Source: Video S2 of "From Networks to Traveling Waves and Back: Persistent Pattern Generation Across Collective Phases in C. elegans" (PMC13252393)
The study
The authors put about 20,000 synchronized Day 1 adult worms in a droplet at the left edge of a rectangular E. coli OP50 lawn (about 110 × 30 mm) on agar, film how the crowd behaves, and build an agent-based model of it.

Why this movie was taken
It sets experiments beside simulations for two strains. Four panels: a (top left) N2, the lab reference strain, experiment; b (top right) N2 simulation, preferred local density PD = 6; c (bottom left) DA609, npr-1(ad609) null, a strain that aggregates at higher densities, experiment; d (bottom right) DA609 simulation, PD = 12. Experiments are bright-field at 20°C, one frame per 10 s, full microscope field 68 × 51 mm; worms look dark and there is no fluorescent marker. In simulations, dark means high worm density; agents start beside a food patch. Playback is sped up 250, 492, 467 and 600 times (a to d). Space and time scales are adjusted between panels, so speeds and sizes cannot be compared directly. No clock is visible in the frames seen.

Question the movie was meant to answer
How does the spatial arrangement of each crowd change over time, and how alike are experiment and simulation in each strain?

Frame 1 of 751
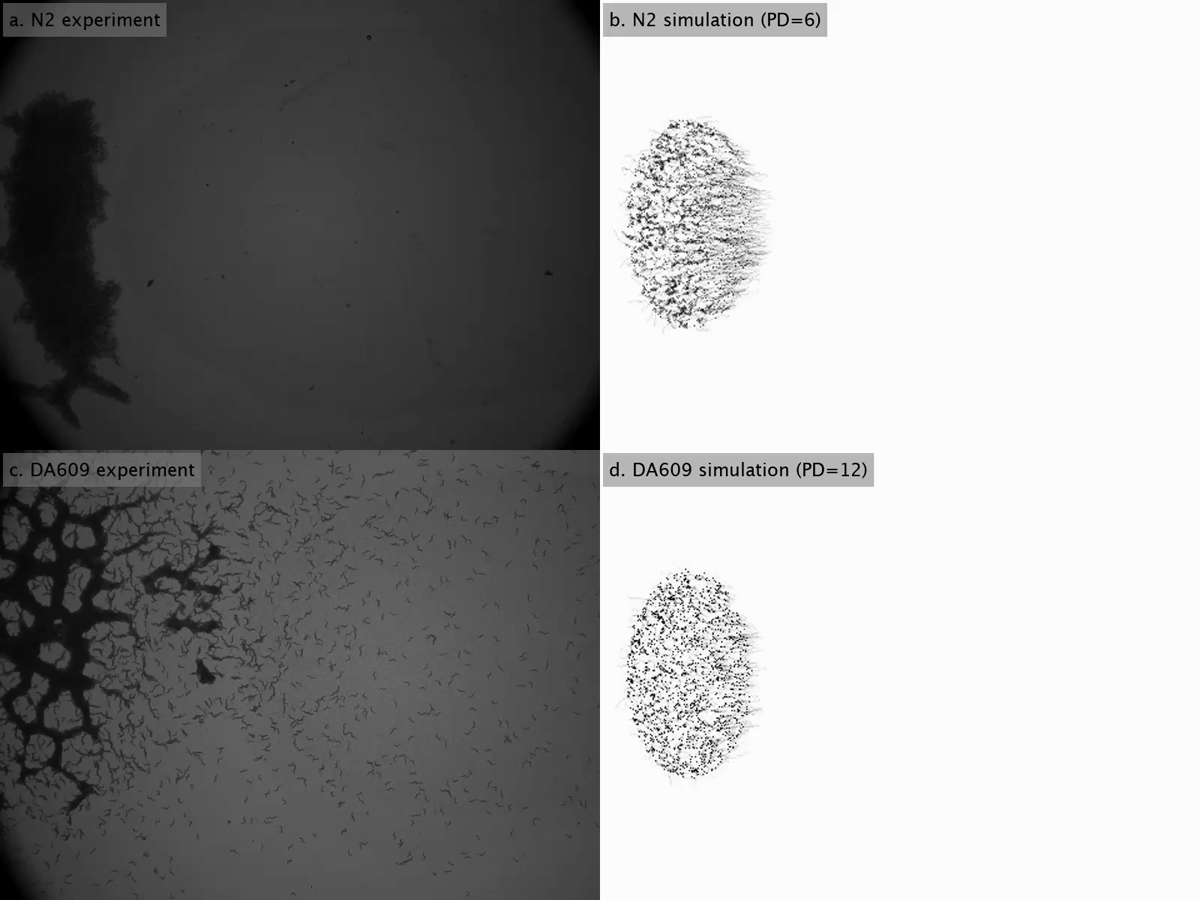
Each crowd is about 20,000 young adult worms beside a bacterial lawn, and every worm must balance feeding against crowding. A worm grazes by pumping bacteria into its pharynx while crawling, so a packed crowd strips food and probably oxygen locally. From other work, the neuropeptide receptor NPR-1 restrains the RMG hub circuit, which integrates oxygen input from URX neurons with pheromone and other cues. N2 carries a highly active receptor and mostly feeds alone; npr-1 nulls such as DA609 avoid high oxygen and gather into groups on food. Yet thousands of N2 worms released together also pile up at a lawn's edge and swarm across it [PMC7202895]. The model reduces this to a preferred local density, 6 or 12, and the movie tests whether that one difference can reproduce each strain's collective pattern.

The N2 worms are still packed in one ragged mass just outside the faintly visible lawn, with a branched extension at one end and almost no worms ahead. The DA609 worms already form a network of thick, worm-packed strands around sparser gaps, with a few clumps close to the lawn's edge and many individuals roaming over it. The panels start at different stages and scales, so this does not show that DA609 spreads faster. N2 agents already stream foodward from one flank, whereas DA609 agents sit mostly in compact, scattered clumps.

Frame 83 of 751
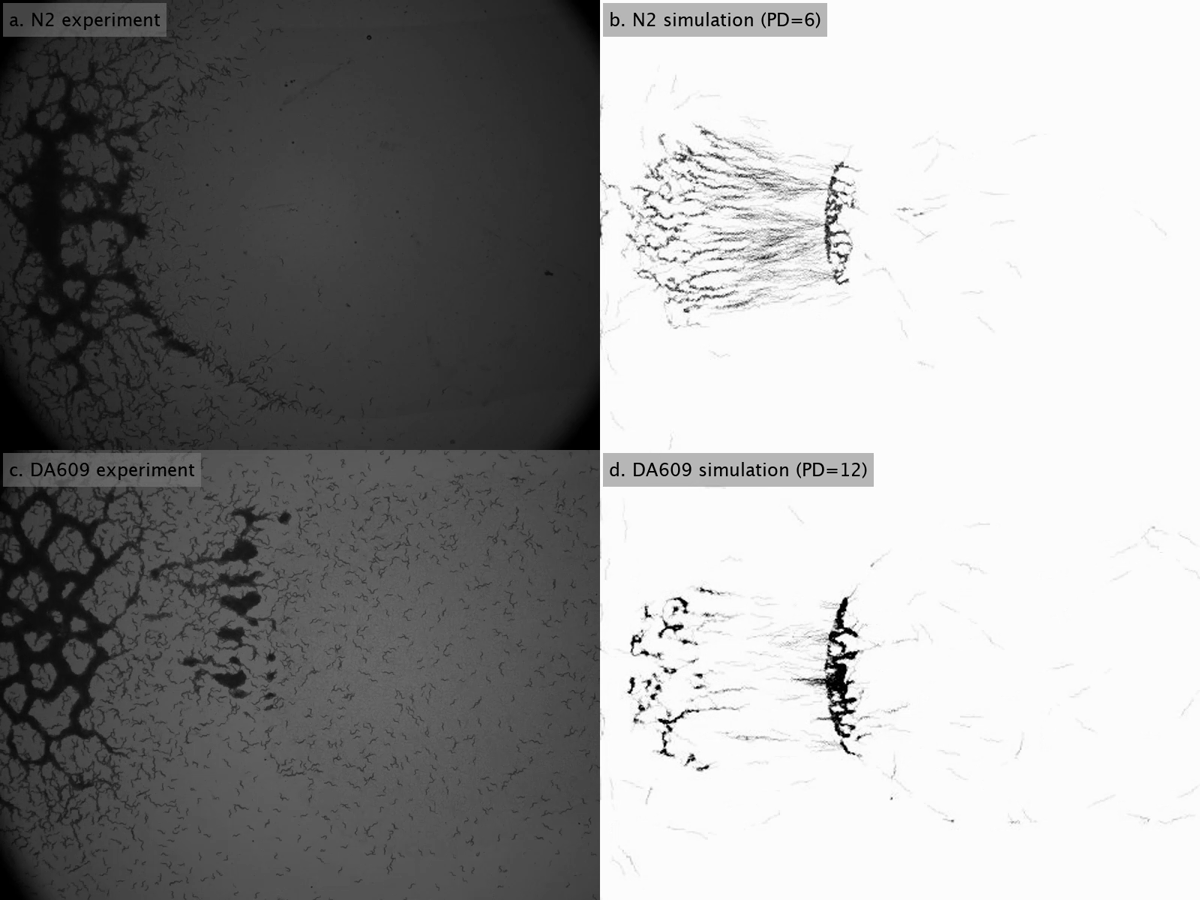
The N2 crowd is breaking up from a packed mass into a meshwork. Its edge first pushed out worm-packed branches; then, from one end, the branches frayed into finer strands and single worms, and gaps opened through the rest. A thick core persists, while a trail of worms leads out from one side. This resembles DA609's opening pattern, so the network is not specific to npr-1 loss, and the first-frame contrast probably reflected stage. Probably, soaking in of the droplet gives worms traction, while surface-water adhesion and contact hold strands together.

DA609 keeps rearranging its network, but its forward strands have condensed into a row of compact clumps, probably near the food boundary, where worms slow to feed and gather.

Both simulations drain foodward in streams and pile up in a band, probably where food begins. The PD = 12 band is denser and its source emptier, as expected if its agents tolerate tighter packing, although the panels' clocks differ.

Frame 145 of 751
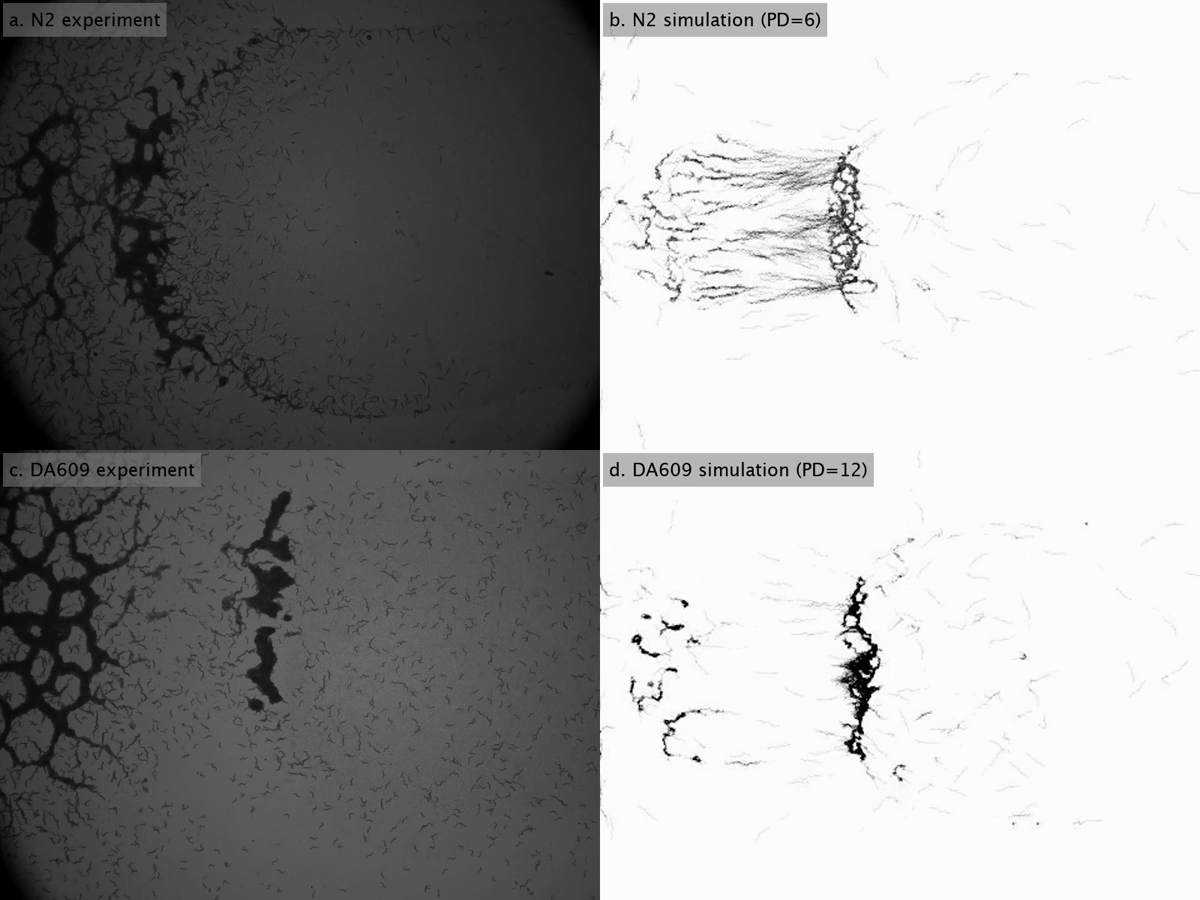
The N2 crowd has split into a shrinking source and a feeding front. Its thick core has thinned to a remnant, while the leading strands have thickened into a separate arc of gap-riddled clumps. Worms also line two curved flanks that follow the lawn's faintly visible rim, so the earlier one-sided trail was the first sign of that border. Known food responses, dopamine-dependent slowing and turning back at the lawn edge, could trap worms there. Single N2 worms now roam the interior too.

The DA609 clumps have fused into a few solid masses, drawing in trailing strands and edging forward. Worms probably stay where neighbours lower oxygen, then shift as local food runs out, though neither is visible. The source network persists, so recruitment is incomplete.

The models match this contrast: PD = 6 agents widen their band into a fine mesh, while PD = 12 agents keep a denser core with loops. However, the PD = 12 source is isolated clumps, unlike DA609's connected network.

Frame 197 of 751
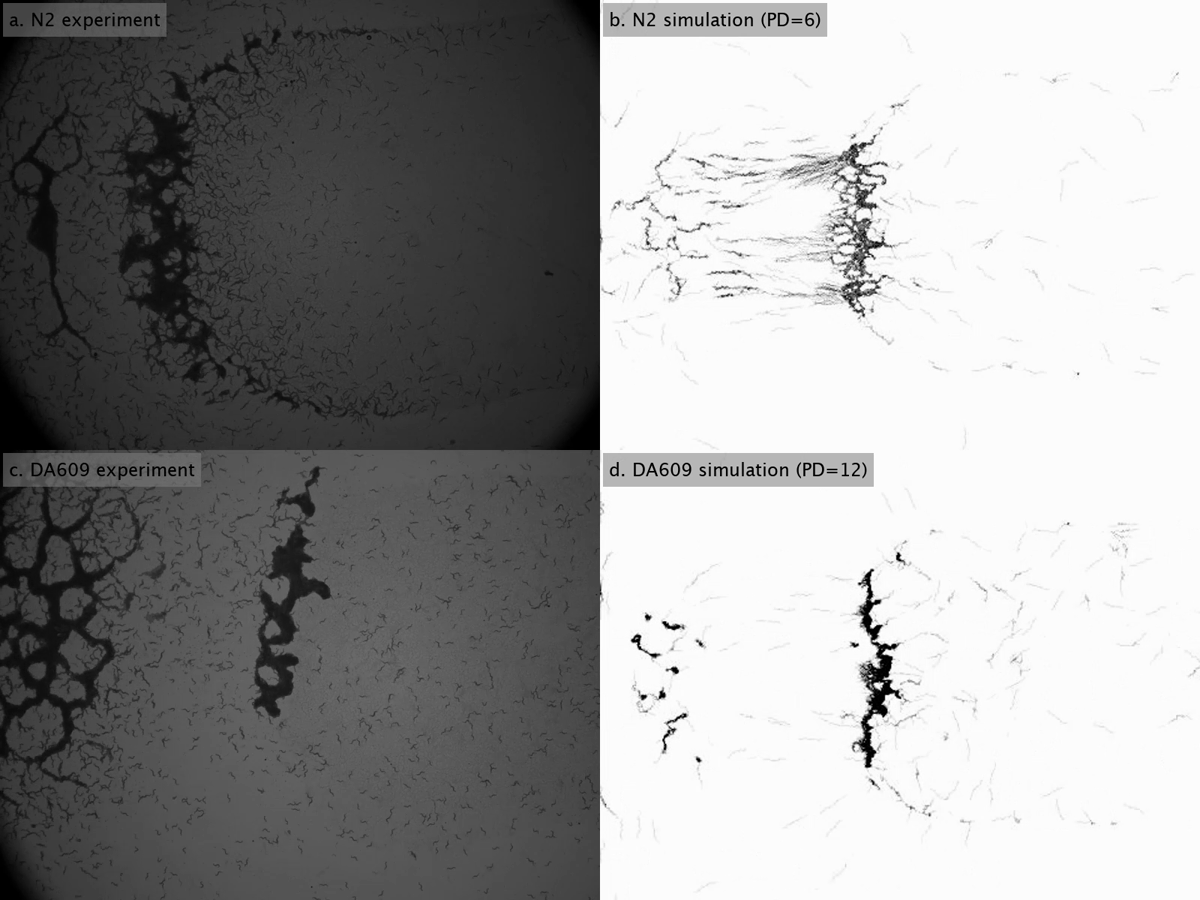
The N2 crowd is completing its move from source to food. Its source has drained to one tapering core with two thin arms, while the front has closed into a continuous, thicker band that still holds gaps. Worms also form small clumps along the rim and fine branches reaching into the lawn, so grazers are probably leaving the band for fresher food.

DA609 worms have joined most of their masses into one band, which creeps forward and opens gaps in places, although small groups at its ends are linked to it only thinly or not at all. Their source strands have thinned, yet the network survives even though this panel covers nearly twice the real time of N2's. That favours slower departure from groups, although npr-1 aggregation is known mainly on food, so moisture or the starting layout may contribute.

The PD = 6 streams are thinning as their band frays forward; the PD = 12 band compacts while its source clumps barely change. The models thus capture fast versus slow draining, but the earlier mesh-versus-solid contrast has weakened between the real fronts.

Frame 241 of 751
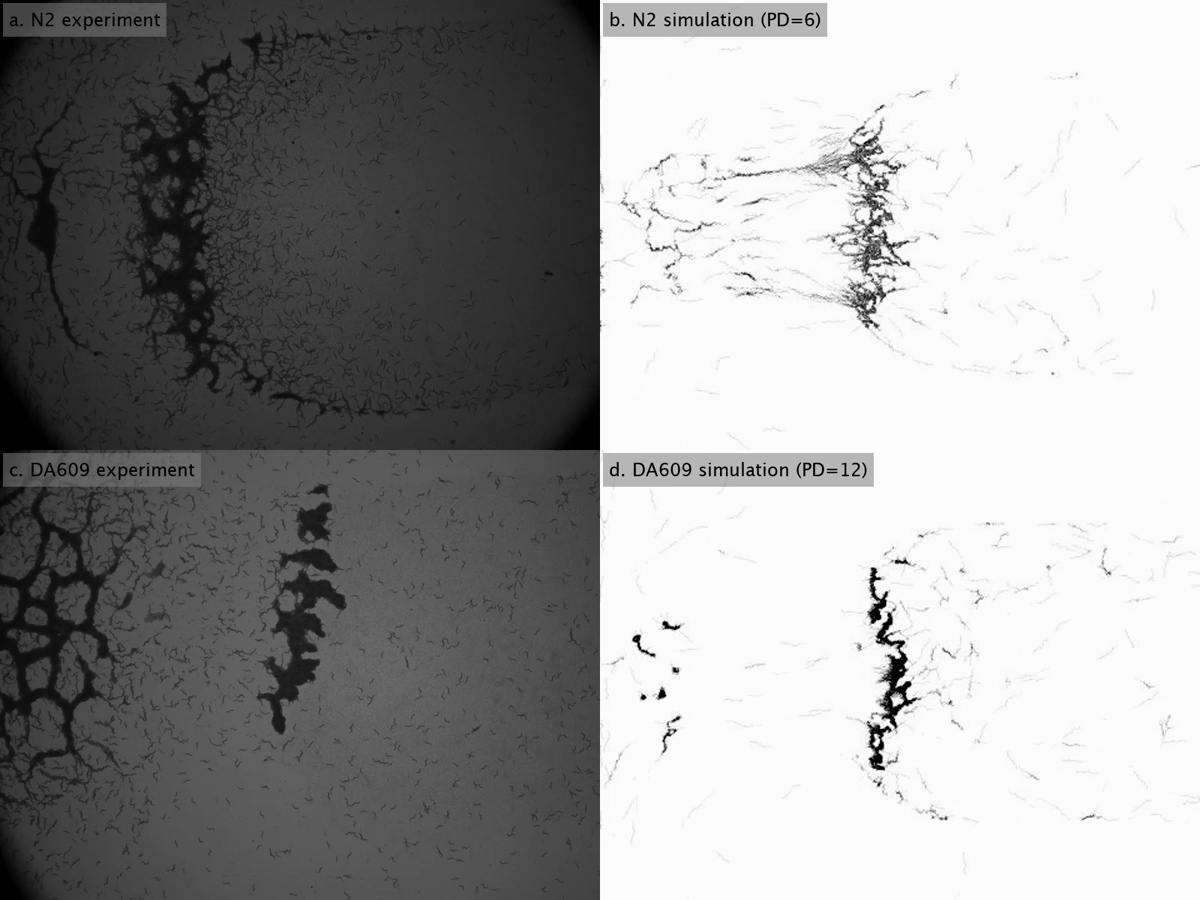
The N2 front is now moving into the lawn as a grazing wave. Its band has shifted slightly forward, its rear is opening into loops, and the net of fine strands ahead reaches deeper. Worms probably leave grazed ground behind and slow on fresh bacteria ahead, so depletion rather than crawling speed would set the pace. The faint shade of the lawn supports this: where the DA609 band has just passed, it is already slightly lighter than before the band arrived, as expected if bacteria were removed.

DA609 worms also advance, but as solid lobes without a comparable net of strands ahead. Their band has partly split into clumps at one end, so cohesion holds locally rather than along the whole front. Their source strands have thinned a little yet remain connected.

PD = 6 agents extend fingers forward while their middle streams fade. PD = 12 agents stay compact but their band breaks into segments, and a few source clumps have dissolved. In both models agents increasingly trace the patch outline, as N2 worms trace the lawn's rim.

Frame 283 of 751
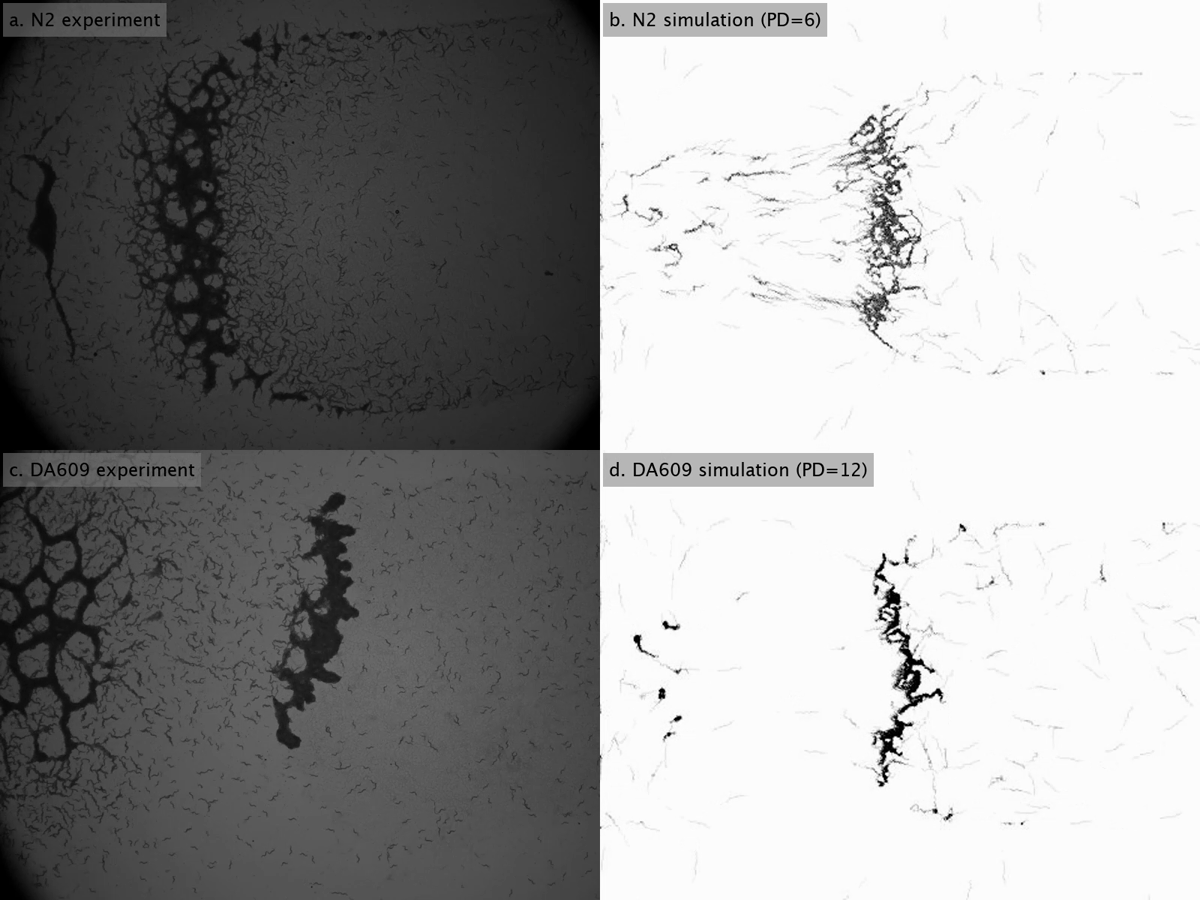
DA609 worms are pulling their front back together while it advances. The clumps that had separated at one end have rejoined, and the whole band now forms one lobed mass, with small gaps opening behind. The earlier split was therefore temporary, and cohesion does act along most of the front. Worms probably crawl off depleted food but stop or turn on losing neighbours, closing breaks. In the source, DA609 strands thin around rounder gaps, yet stay connected.

N2 worms advance only slightly, as their band straightens and opens into a more regular mesh with fine branches both ahead and behind. The rear branches suggest that stragglers leave the food-poor side gradually, in loose files. Lawn just vacated by the bands is now a few percent brighter than before in both strains, while ground off the lawn is almost unchanged, so the bands probably do clear bacteria. One of the source's upper arms has mostly gone.

PD = 6 agents lose much of their upper stream, and their band loosens into loops. PD = 12 agents relink their segments, as in DA609, but into a thinner, jagged chain with one forward spur. Their source stays as a few clumps, still unlike the real network.

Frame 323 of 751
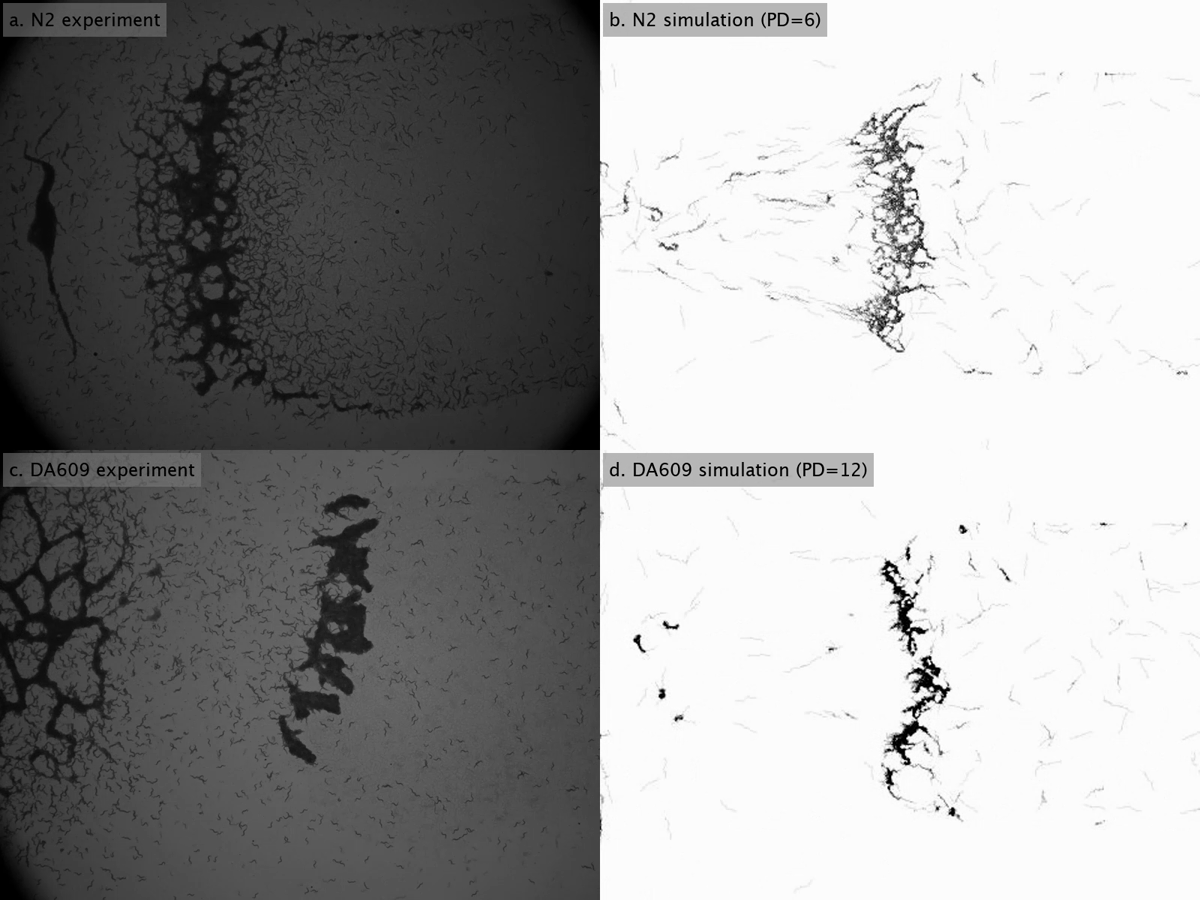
DA609 worms are losing the continuous front again while advancing. First the end groups detached, then clefts deepened between neighbouring lobes, leaving sharp-edged blocks, some still joined behind. Lobes probably advance at different rates as local food runs out, and worms that turn back at each group's edge, a known rule of npr-1 aggregation [PMC6522220], keep the pieces compact. My last note overstated cohesion along the front: it is strong within groups, while links between them break and re-form. In the source, strands have thinned and some mesh walls have opened, but most of the network is still one connected piece.

N2 worms move forward slightly as one perforated band, with fine branches on both sides. Worms ahead of it mostly stay near one spot from frame to frame, as dwelling grazers do, whereas the sparser DA609 worms ahead keep moving on. More N2 worms line one rim in a longer file, while the source remnant barely changes.

PD = 6 agents lose more of their streams and settle into a fine honeycomb resembling the N2 mesh. PD = 12 agents pull in their forward spur and split into dense segments. The model thus captures DA609's breakup, but its segments are branched and ragged rather than broad blocks.

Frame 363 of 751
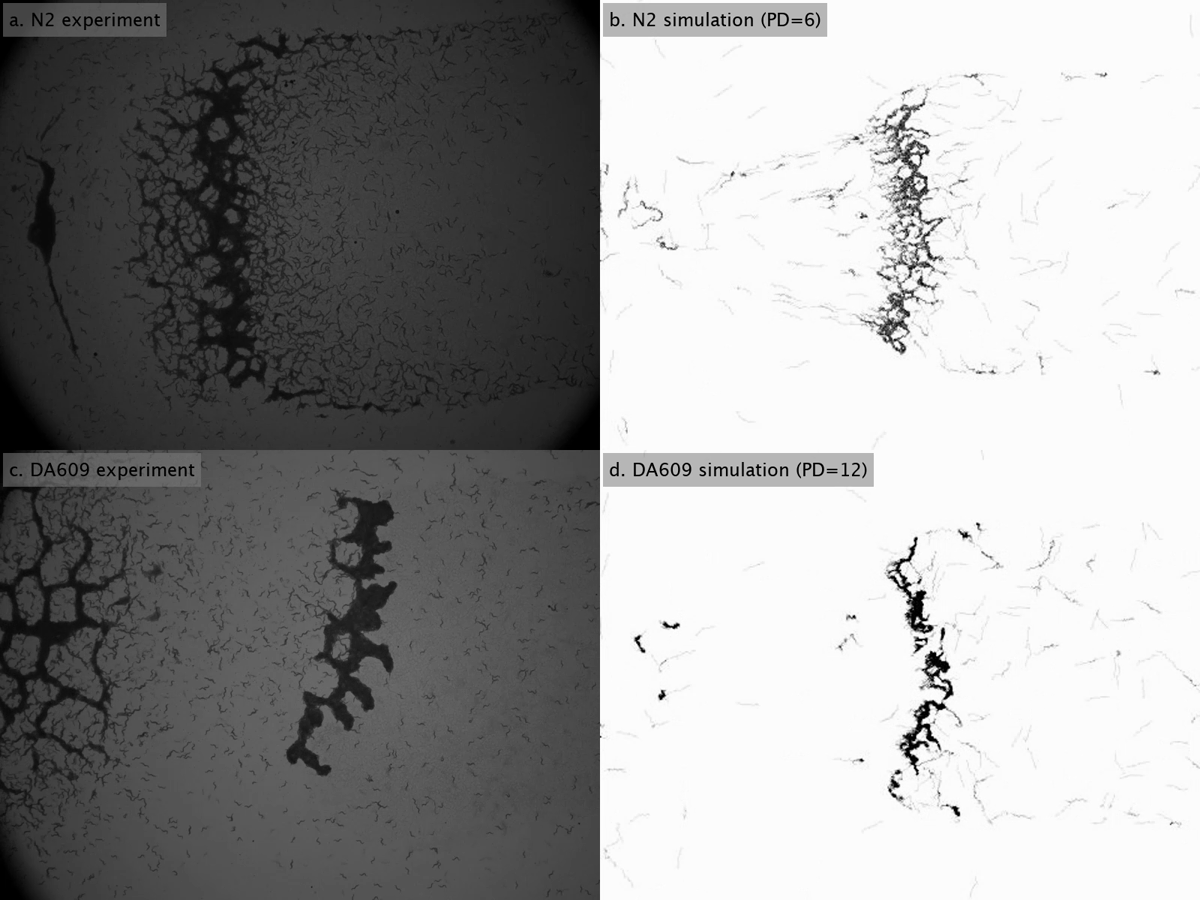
DA609 worms are reconnecting their front for the second time, so splitting and rejoining looks like a recurring part of its advance rather than a lasting breakup. Neighbouring blocks fused first, and the detached end group joined last. The lobes now point into the lawn while worm bridges link them behind, enclosing gaps. Lobes probably push toward fresher food while laggards on grazed ground keep contact with neighbours; a shared water film could also hold the bridges. One end advances less, tilting the band. The source network has lost more fine strands but still holds a connected mesh, so it is draining rather than collapsing.

N2 worms move their dense band slightly forward and leave a broader mesh behind, fitting stragglers that leave depleted ground slowly. Their source barely changes.

PD = 6 agents straighten their meshed band while streams and source fade. PD = 12 agents relink partly into a thin chain, lose one source clump, and roam the patch in greater numbers. The model therefore reproduces reconnection, but not DA609's thick, rear-bridged lobes.

